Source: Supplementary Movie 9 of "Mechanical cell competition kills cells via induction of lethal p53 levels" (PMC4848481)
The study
The authors co-culture wild-type MDCK (dog kidney epithelial) cells with MDCK cells carrying a tetracycline-inducible knockdown of the polarity gene scribble (scribKD), and study how the two populations interact.

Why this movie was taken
It is part of the tests of the role of the adhesion molecule E-cadherin when clones of the two populations meet. Wild-type cells carry a red nuclear marker (RFP); the other population is unlabelled scribKD cells in which E-cadherin is also partially silenced (scribKD E-cadKD). Red fluorescence is overlaid on a grey transmitted-light image, in a single panel. The black line marks the initial point of contact between the two populations. The pale straight bands are probably the grid of a gridded culture dish (not stated for this movie). The printed clock runs from 0 to 21 hours over 8 frames, about 3 h apart if evenly spaced. No scale bar is visible in the frames supplied.

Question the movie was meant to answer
How do the two populations, and the boundary between them, behave over time after contact when E-cadherin is reduced in the scribKD cells?

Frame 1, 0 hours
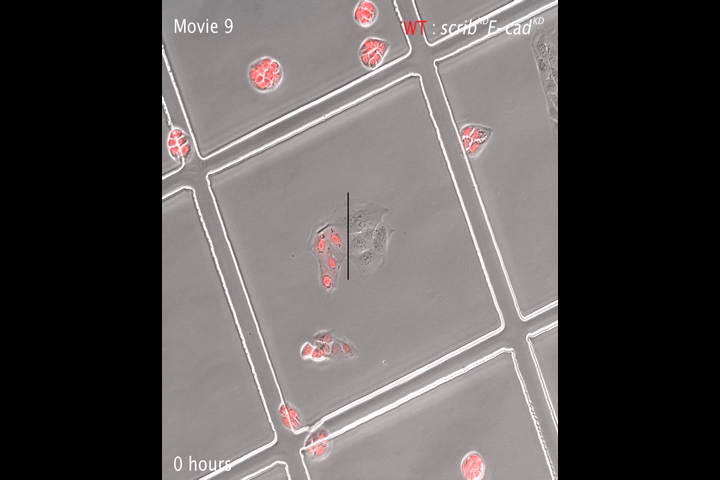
Two small epithelial clones have just met. MDCK cells normally form cohesive sheets, in which E-cadherin binds neighbouring cells through its extracellular domain and couples their junctions, via catenins, to contractile actomyosin. Scribble helps set apical-basal polarity and stabilise junctions; in earlier work, scribble-deficient MDCK cells die mainly when wild-type neighbours crowd them (PMC8137148). The experiment asks whether E-cadherin in the scribKD cells matters for that encounter: does the boundary stay put, or does one population advance while the other retreats?

At contact, a wild-type clone with four RFP-positive nuclei abuts about four or five unlabelled scribKD E-cadKD cells. The knockdown cells are flat and broadly spread, as MDCK cells lacking Scribble are in other work (PMC3511384), consistent with weak cell-cell cohesion relative to substrate adhesion. One thin unlabelled margin, probably from the knockdown cell at the far end, already reaches across the line beside the wild-type cells, so flanking begins with contact. The touching wild-type cells are also spread, whereas most isolated wild-type colonies are compact domes with phase-bright borders. Contact may have prompted that flattening, but one frame cannot show it, and a nearby separate wild-type cluster is partly spread too. With free space around both clones, neither is confined, so any boundary shift should reflect migration, adhesion or growth rather than crowding by a full monolayer.

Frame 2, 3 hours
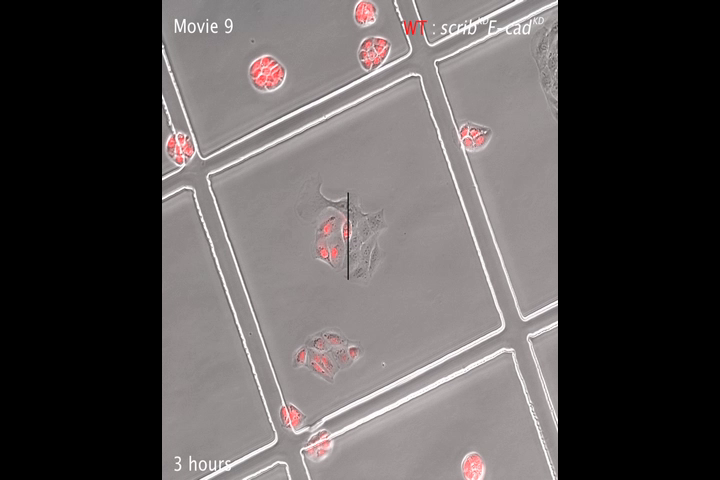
The two clones are remodelling their contact, but neither has pushed the other back as a coherent front. Beside the far end of the wild-type clone, an unlabelled cell, presumably scribKD E-cadKD, has enlarged the thin margin already lying across the contact line into a broad fan-shaped lamella on bare substrate, tethered to its clone by a narrow neck. This suggests Rac/Arp2/3-driven protrusion in a cell only loosely held by its neighbours, though free space alone could permit it.

The wild-type clone still has four RFP-positive nuclei, but it has rearranged from a column into a shorter group. One nucleus now lies on the line in a narrow, phase-bright cell; it may be squeezed between neighbours or partly detached. The knockdown clone seems to contain more cells, probably through division, which I cannot confirm across 3 h.

The separate wild-type cluster has also flattened without touching knockdown cells, weakening my suggestion that contact prompted spreading.

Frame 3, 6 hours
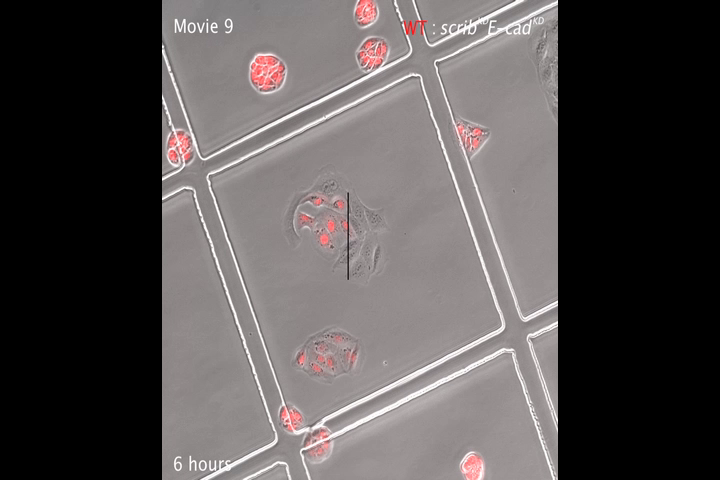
The two populations are now intermingling rather than holding a straight front. The unlabelled cell that fanned out by 3 h has wrapped a crescent-shaped lamella around the wild-type clone's free side, its cell body now lying outside the RFP-positive nuclei. That body holds two adjacent round nuclei, so it may be binucleate or just divided. On the opposite side, knockdown cells have slipped across the initial line into space the wild-type cells vacated. So far, wild-type cells show no coordinated advance against them.

Contact nevertheless persists: wild-type cells stretch toward the crescent, leaving a gap with smooth, concave edges. Such edges usually mean contractile tension between anchored points, so some heterotypic adhesion probably remains, through residual E-cadherin or other cadherins. The crescent may be pulling these cells outward, or they may be crawling after it.

The wild-type clone now has six RFP-positive nuclei instead of four, most simply from two divisions. This weakens my idea that the phase-bright cell at 3 h was detaching; it may have been rounding for mitosis.

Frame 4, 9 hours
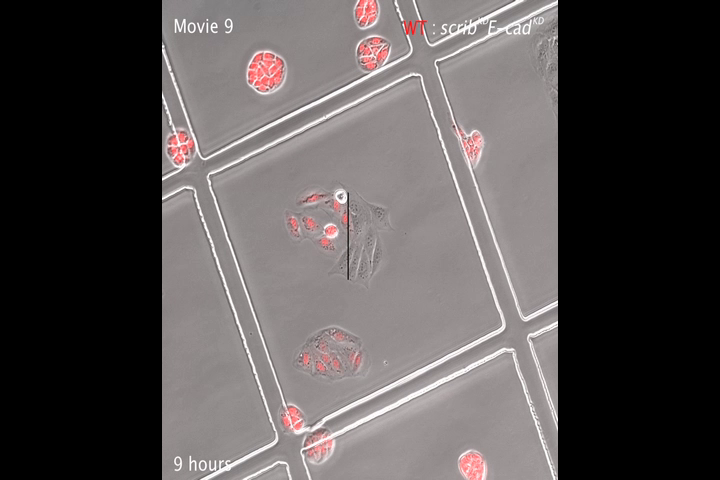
The unlabelled crescent cell has given up its flank position: its lamella is gone, and a rounded, phase-bright cell without RFP, probably the same one, now sits near the far end of the initial line. Rounding for mitosis would explain this, since dividing epithelial cells dismantle focal adhesions and retract, but detachment or death could look similar. The intermingling I described at 6 h has therefore partly reversed.

Wild-type cells now occupy much of the crescent's former place. The smooth-edged gap has opened onto free substrate, as expected if the crescent had anchored it. One wild-type cell is elongated and nearly detached, so the clone is looser, whereas the separate wild-type cluster below remains cohesive. RFP-positive nuclei number seven, suggesting another division, and one wild-type cell is rounded, probably in mitosis.

Nearer the line, knockdown cells have become elongated and roughly parallel, and one still reaches across it. The main boundary has hardly moved, so neither population is clearly displacing the other.

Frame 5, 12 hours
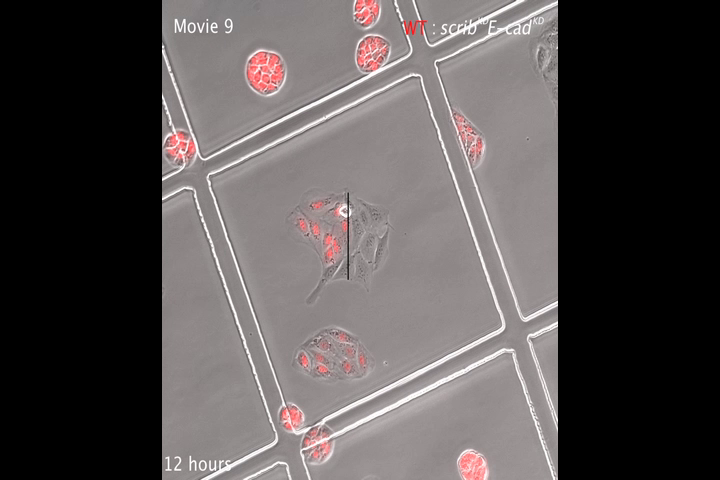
The wild-type clone has recovered its cohesion. The nearly detached cell has broadened and rejoined its neighbours, and the gap has closed into a continuous sheet, as expected if spreading cells rebuilt E-cadherin junctions once they met again. The rounded wild-type cell seen at 9 h has most likely divided, since two close RFP-positive nuclei now lie near its former position and the total has risen from seven to eight.

The unlabelled rounded cell, if it is the same one, remains round and phase-bright at the line. MDCK mitosis usually takes about an hour, so my mitotic reading now looks less likely than detachment or death, although a second cell rounding up would look similar.

At the near end, a knockdown cell has sent a long, narrow extension past the wild-type edge onto bare substrate, again behaving as a loosely held individual. Elsewhere, the populations still meet close to the initial line: wild-type cells have regrouped without driving the knockdown cells back.

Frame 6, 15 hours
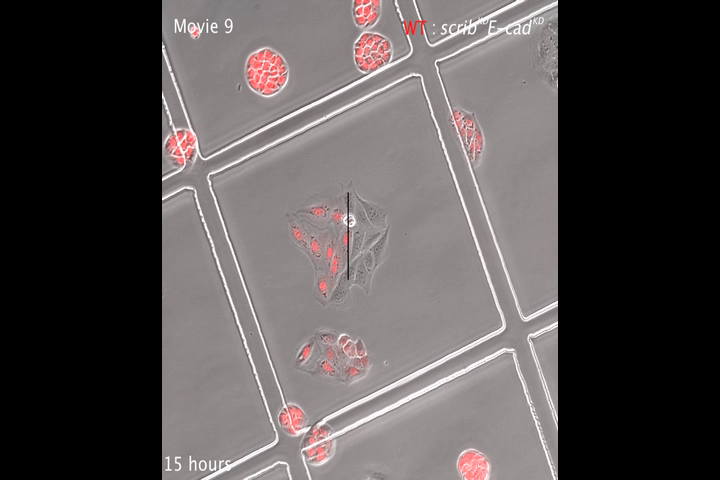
Wild-type cells have extended along the near end of the boundary, where the knockdown cell's narrow extension lay at 12 h. An RFP-positive nucleus now sits beside that extension's former base, while the knockdown cell, probably the same one, has shortened into a broad lamella alongside. Mutual contact could have redirected both, but the extension may simply have retracted, letting a wild-type cell spread into the space. They remain closely apposed and the middle of the boundary is still near the initial line, so this is a local rearrangement, not an advancing front.

The rounded, unlabelled cell, if it is the same one, is still detached-looking at the line. Its width is unchanged since 9 h, so it has neither shrunk nor fragmented, but six hours without respreading and a lumpier interior favour death or mitotic arrest over a normal division. Neither shows that wild-type cells caused it.

In the separate wild-type cluster, several small cells on one side are raised, with phase-bright borders, and nuclei number nine or ten instead of eight, so recent division probably explains their height. The wild-type clone touching knockdown cells stays flat, with eight visible nuclei as before.

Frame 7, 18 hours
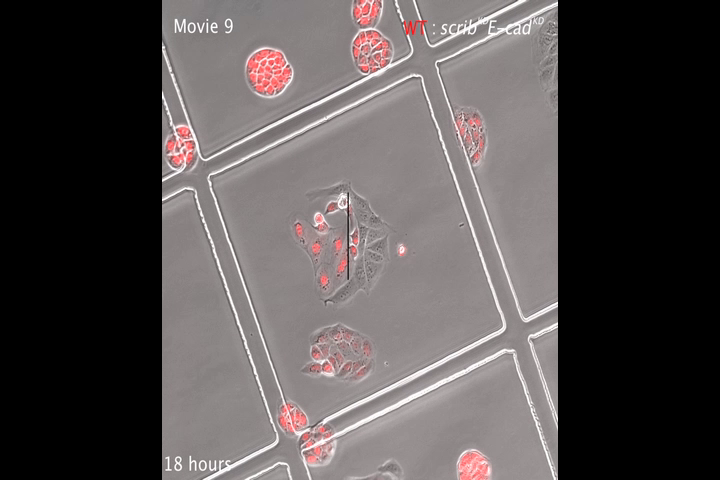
The wild-type clone is dividing faster than it restores cohesion. RFP-positive nuclei have risen from eight to about eleven, and small paired cells, one still round and phase-bright, lie near three former single nuclei, suggesting three recent divisions. Mitotic retraction probably helped open the gap that now separates the cells at the far end from the main sheet.

One pair sits just beyond the initial line, so the middle of the boundary has shifted by about one nuclear diameter toward the knockdown cells. At both ends, however, knockdown cells stretch past the line along the wild-type flanks. The opposing movements still argue against one population displacing the other.

The rounded, unlabelled cell probably persists, now nearer the far end and so perhaps only loosely attached. A bright, RFP-positive body on bare substrate beyond the knockdown clone may be a dead wild-type cell; its origin is unclear.

In the separate wild-type cluster, the cells raised at 15 h are flat again, nuclei are more numerous, and a different edge now carries phase-bright, raised cells, as expected if cells round, divide and respread in turn.

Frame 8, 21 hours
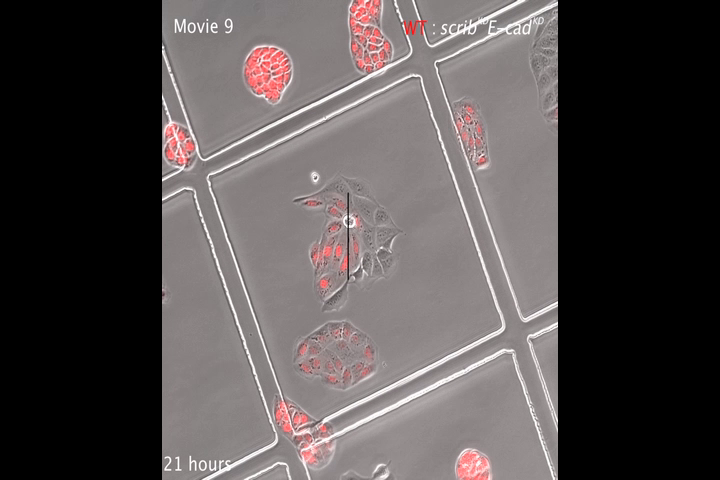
The wild-type clone has closed the gap and rebuilt a continuous sheet, with about eleven RFP-positive nuclei as at 18 h. The loosening I described then was therefore temporary: daughter cells probably respread and re-formed E-cadherin junctions. A wild-type cell now lines the underside of the far knockdown cell's tapered extension, so heterotypic contact persists despite E-cadherin silencing.

The wild-type edge now bulges about one to one and a half nuclear diameters past the initial line along its middle, while the knockdown clone's outer edge has spread outward. The knockdown clone has also gained cells, so growth and slow displacement cannot be separated. At both ends, knockdown cells still flank the wild-type clone. Beside the near half of the bulge, several knockdown cells have pulled up phase-bright, partly blebbed borders, suggesting local contraction, compression or damage.

A round, unlabelled cell of the earlier size sits on the line among wild-type nuclei. The persistent round cell is the simplest identity, though a new mitosis is possible. A smaller phase-bright body on bare substrate beyond the far end is probably cell debris of unknown origin.

After 21 h the boundary is interlocked and has moved little. That fits E-cadherin being needed for directed displacement, but needs comparison with scribKD cells that keep normal E-cadherin.

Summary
MDCK cells hold clones together through E-cadherin junctions while protruding onto free substrate and dividing. At 0 h, a four-nucleus wild-type clone touched a flat clone of scribKD E-cadKD cells, one of which probably already reached past the line. By 3–6 h, an unlabelled cell had fanned out and wrapped the wild-type clone's free side, while other knockdown cells crossed the initial line. By 9 h, that crescent had gone and a rounded, unlabelled cell, probably the same one, lay near the line; a similar cell was there in every later frame. The wild-type sheet loosened at 9 and 18 h but was continuous again at 12 and 21 h, probably as cells respread and rebuilt junctions. Its RFP-positive nuclei rose to about eleven, so the clone grew by division. By 21 h, a few wild-type nuclei lay just past the line, some knockdown cells beside them had phase-bright, blebbed borders, and knockdown cells flanked the wild-type clone at both ends. The populations had interlocked, with only a small late shift of the middle.

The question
With E-cadherin reduced in the scribKD cells, the populations stay in contact and exchange territory locally, with little net displacement. Individual knockdown cells extend around wild-type cells at 6, 12, 18 and 21 h. The middle of the boundary stays near the line to 15 h, then shifts about one to one and a half nuclear diameters toward the knockdown side by 21 h. That clone's outer edge moves outward too, but the clone is also growing, so weak displacement cannot be excluded. In the study's Movie 4, where scribKD cells keep normal E-cadherin, the leading scribKD nuclei move about eight nuclear diameters away in the nine hours after contact, with wild-type cells following. That contrast supports a role for E-cadherin in directed displacement. It remains partial: the clones differ in size and setting, neither movie measures the silencing, and this one shows a single encounter at 3 h intervals.

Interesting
First, an unlabelled cell rounds up at the boundary by 9 h, looks lumpy at 15 h and, if it is one cell, is still round and no smaller at 21 h. It could be a competition-related death, an incidental death or a failed mitosis; the crescent cell's two nuclei at 6 h keep the last open. I favour death only weakly. A caspase reporter, finer time-lapse and knockdown-only controls would separate these.

Second, wild-type colonies differ in form: some stay compact domes, while others, including the separate cluster near the clone, spread without touching knockdown cells. I am confident of the difference. Its cause, perhaps local adhesion, colony history or secreted signals, is a guess; patterned substrates and conditioned medium would test it.

Third, the smooth concave gap at 6 h and the tapered extension lined by a wild-type cell at 21 h suggest that knockdown cells still bear some tension against wild-type neighbours. Confidence is low to moderate. Laser ablation of these contacts, E-cadherin and cadherin-6 staining, and complete E-cadherin knockout would show whether residual cadherin carries the load.

